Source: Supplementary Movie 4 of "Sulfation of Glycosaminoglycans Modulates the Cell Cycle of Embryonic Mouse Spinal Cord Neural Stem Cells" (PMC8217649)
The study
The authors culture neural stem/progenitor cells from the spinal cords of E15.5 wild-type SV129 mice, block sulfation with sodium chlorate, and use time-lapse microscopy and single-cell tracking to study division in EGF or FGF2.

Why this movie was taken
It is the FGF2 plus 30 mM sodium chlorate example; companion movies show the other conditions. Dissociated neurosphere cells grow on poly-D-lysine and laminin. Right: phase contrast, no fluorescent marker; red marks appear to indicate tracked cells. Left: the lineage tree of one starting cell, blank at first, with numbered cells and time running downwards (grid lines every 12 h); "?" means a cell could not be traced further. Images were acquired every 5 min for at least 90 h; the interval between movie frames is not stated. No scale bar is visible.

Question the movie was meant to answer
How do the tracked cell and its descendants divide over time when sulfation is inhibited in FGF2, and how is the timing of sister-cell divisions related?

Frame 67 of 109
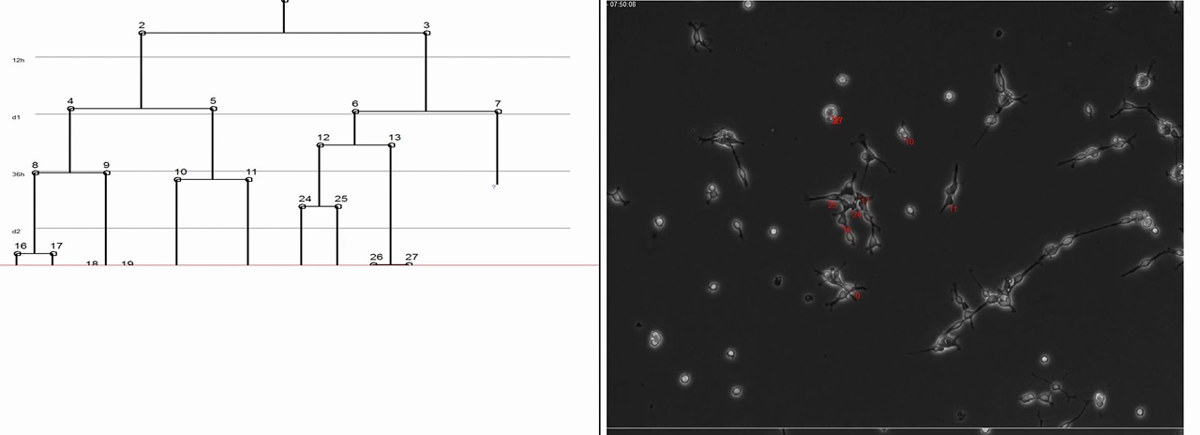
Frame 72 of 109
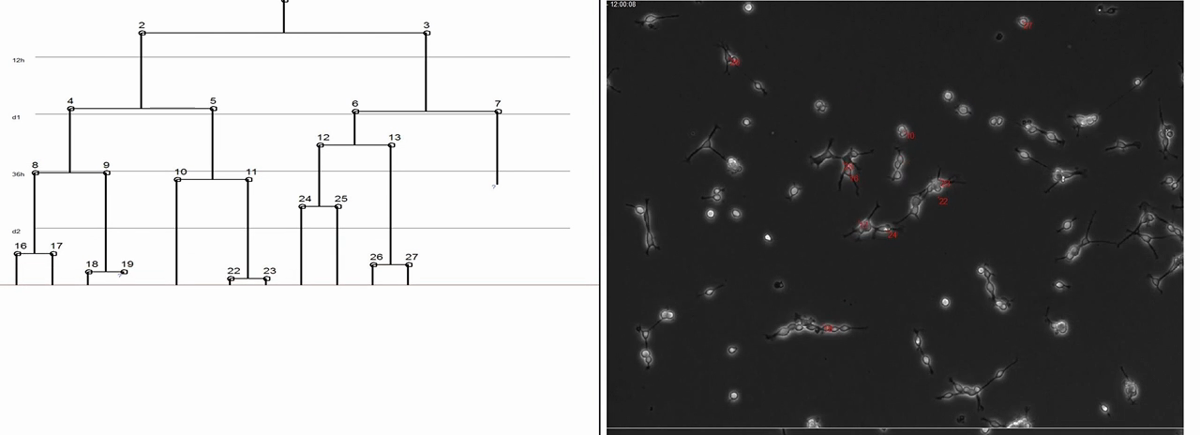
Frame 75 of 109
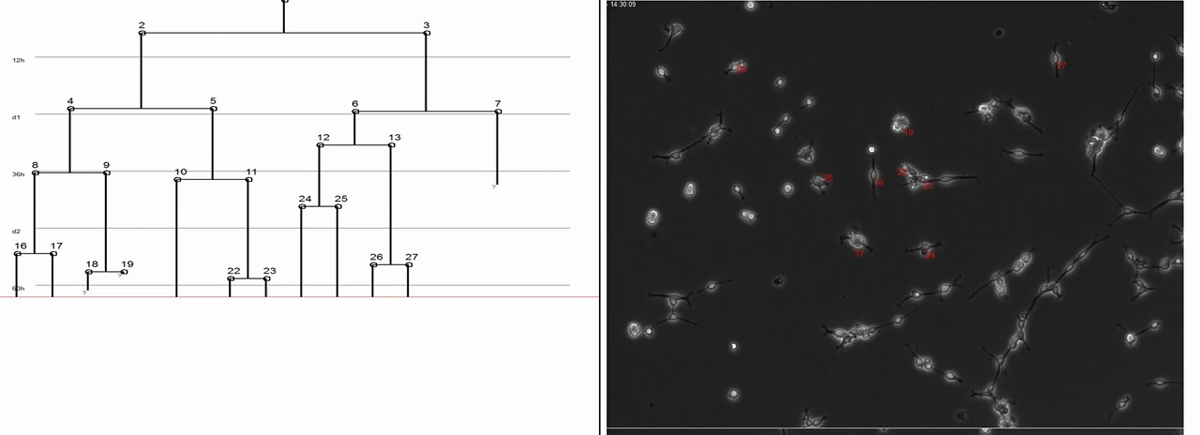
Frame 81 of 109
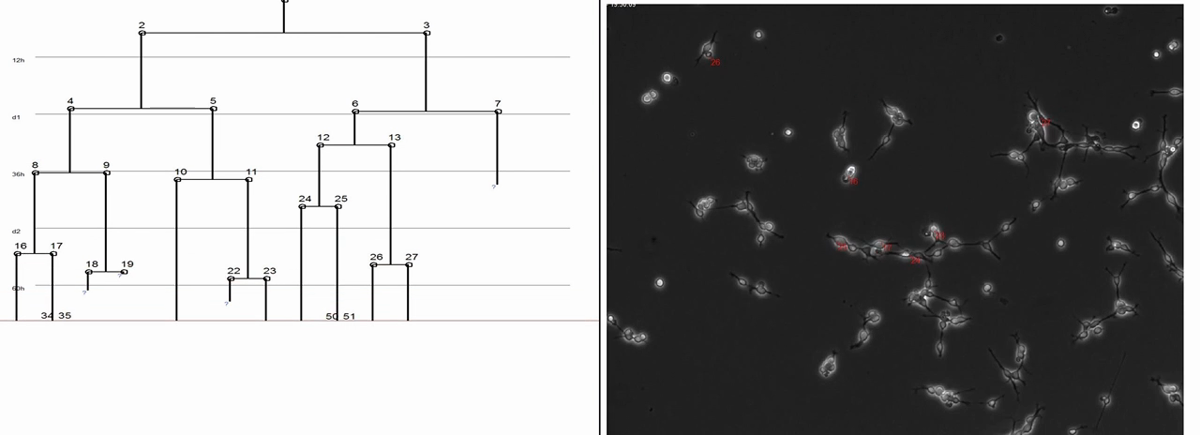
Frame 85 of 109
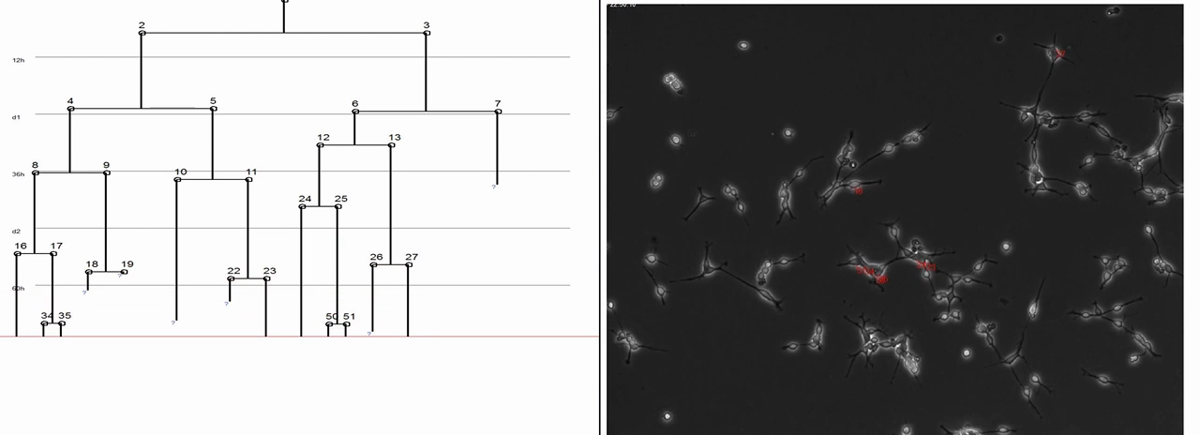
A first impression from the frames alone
Fifth divisions pair up across the two founder branches, although sisters are hours apart. By the tree, the six observed fifth divisions fall into three cross-branch pairs: 17 with 25 (both about 68 h), 16 with 27 (about 75.3 and 76.4 h) and 23 with 24 (about 80.8 and 80.5 h). The paths to these times differ greatly: about 16, 13, 17 and 15 h for the line to 17, against about 16.5, 7, 13 and 25 h for the line to 25. Sisters 16/17 and 24/25 differ by about 7 and 12 h. The observed fourth divisions spanned about 15 h (43 to 58.5 h), while the fifth span about 13 h, so dispersion did not grow as independent cycles would predict. Established work in other mammalian cells shows that cousins can correlate when mothers and daughters do not, which suggests a hidden inherited timer, size control or circadian gating. Here that is inference. Chance and the loss of slow cells (7, 10, 18, 19, 22 and 26 have no recorded division) could create the pattern.

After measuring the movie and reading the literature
Matching division times across two cell branches
In one family of chlorate-treated mouse spinal-cord stem cells, the six recorded fifth-round divisions fall into three near-simultaneous pairs that cross the two founding branches, but this is six divisions in one patchily tracked tree, and whether it is more than coincidence or uncertain tracking cannot be told from the published material.

Neural stem cells from embryonic mouse spinal cord were filmed while sulfation was blocked in FGF2. The first reader noticed that sisters divide hours apart, yet fifth-round divisions line up across the two founder branches, and suggested a hidden timer.

The decisive test, the same measurement in all tracked families, cannot be run here, and my simulations do not easily reproduce the exact pairing. So the cause stays open.

What is seen: in one tree, six of six recorded fifth divisions form three cross-branch pairs, 17 with 25 (67.97, 68.14 h), 16 with 27 (75.20, 76.40 h) and 24 with 23 (80.57, 80.79 h), while sisters differ by 7.2 and 12.4 h. Third and fourth divisions do not pair (mean gaps 5.8 and 5.7 h), and a sixth division joins the last cluster.

One half of the argument fails. Dispersion that does not grow is ordinary: independent cycles give a smaller fifth than fourth range in 18-59% of runs, 45-80% with loss, and both control trees in Figure 4 narrow at the film's end.

The other half is unresolved. The exact tightness occurs in 0.03-0.35% of independent-cycle runs and 1.2% of uniform draws. But it was chosen after looking; a looser criterion is met in 1.3-11% of eligible trees. Crossing branches adds nothing: 8 of 20 labellings pair as well.

The images add doubt. Two of three pairs divide in or beside clumps, 24's daughters are both lost at birth, and cell 6, with its 7 h cycle, touched an unlabelled neighbour. No identity error was proved. There is no significant rhythm and no clear culture-wide pulse, by an unvalidated count.

Elsewhere: Movies 1 and 2 have no trees. Movie 3, chlorate in EGF, re-converges but not beyond shuffling (p=0.12-0.17) and lacks tight pairs. Figure 4E, the other FGF2 + chlorate tree, keeps a 17 h branch gap but is too shallow to test the fifth round. Against me, Figure 4B has two near-simultaneous cross pairs.

The paper reports sister asynchrony; I found no cross-branch analysis in what I read. The nearest known result is second-cousin correlation of cycle lengths in other cells (PMC7018508). What remains new is one unproven coincidence.

I commit to chance with truncation (55%), then tracking ambiguity (20%) and an inherited timer (12%), all inferred.

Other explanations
1. Tracking ambiguity, about 20%. FOR: 2 of 3 pairs divide in or beside crowded clumps, 24's daughters are lost at birth, cell 6 may have been confused with a neighbour. AGAINST: no swap was demonstrated, and the authors tracked at 5 min, ten times finer than this film.
2. Inherited timer or size control linking cousins, about 12%. FOR: rarity of the pairing; known in other mammalian cells (PMC7018508, PMC9822260). AGAINST: sisters 16/17 and 24/25 are unlike, where published cells have similar sisters (PMC6299096); earlier generations do not pair.
3. Local coupling within a clump, about 7%. FOR: 17/25 and 23/24 share clumps. AGAINST: 16 divides far from the clump holding 24 and, as I read it, 27. Not tested further.
4. Circadian gating, about 3%. AGAINST: 24 h phase concentration R=0.24 over 18 divisions; best period 7.4 h, p=0.18. Eighteen divisions over under four days cannot exclude it.
5. Culture-wide pulse, about 3%. AGAINST: compact bright object counts show no clear peak at 68, 75 or 81 h; frame jumps are near 21 and 64 h. The count was not validated as a mitosis detector, so this null counts for little.

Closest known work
Nearest: PMC7018508 (opened, passages): cycle lengths correlate up to second cousins while ancestral correlations fade, explained by inherited size and speed. Differs: many trees, censoring removed, neuroblastoma/ES cells, cycle lengths rather than absolute division times. Left as new here: only an unproven coincidence between second cousins whose own sisters are asynchronous, in 1 tree.
PMC9822260 (opened, passages): hidden-factor patterns in six datasets.
PMC6299096 (opened, passages): colon cancer cells, sister r=0.73, cousin 0.34, mother-daughter about 0; circadian model.
PMC13473582 (opened, passages): bone marrow stromal colonies more synchronous per generation than a non-interacting model, strongest early.
PMC6078350 (opened, passages): same laboratory and cell type without chlorate; most siblings divide within a few hours.
PMC12271079, PMC12002663: search only, not opened.

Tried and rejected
Branch-label permutation: p=0.4. Rhythm scan: 24 h R=0.24, best 7.4 h p=0.18. Culture-wide pulse: none clear, detector not validated. Movie 3 re-convergence: p=0.17 and 0.12 against within-generation shuffles, mother-daughter r=+0.42, so no compensation shown. Measurements against my reading: exact pairing rare in all nulls (0.03-1.2%); best looser rates still only 1.3-11%; Fig 4B has five of six fifth divisions within about 0.6 h, read by eye from a low-resolution figure. Search for neighbour-driven mitotic synchrony: nothing relevant. 'Not real' under novelty means the effect is not established beyond chance; the division times themselves are real tree readings.

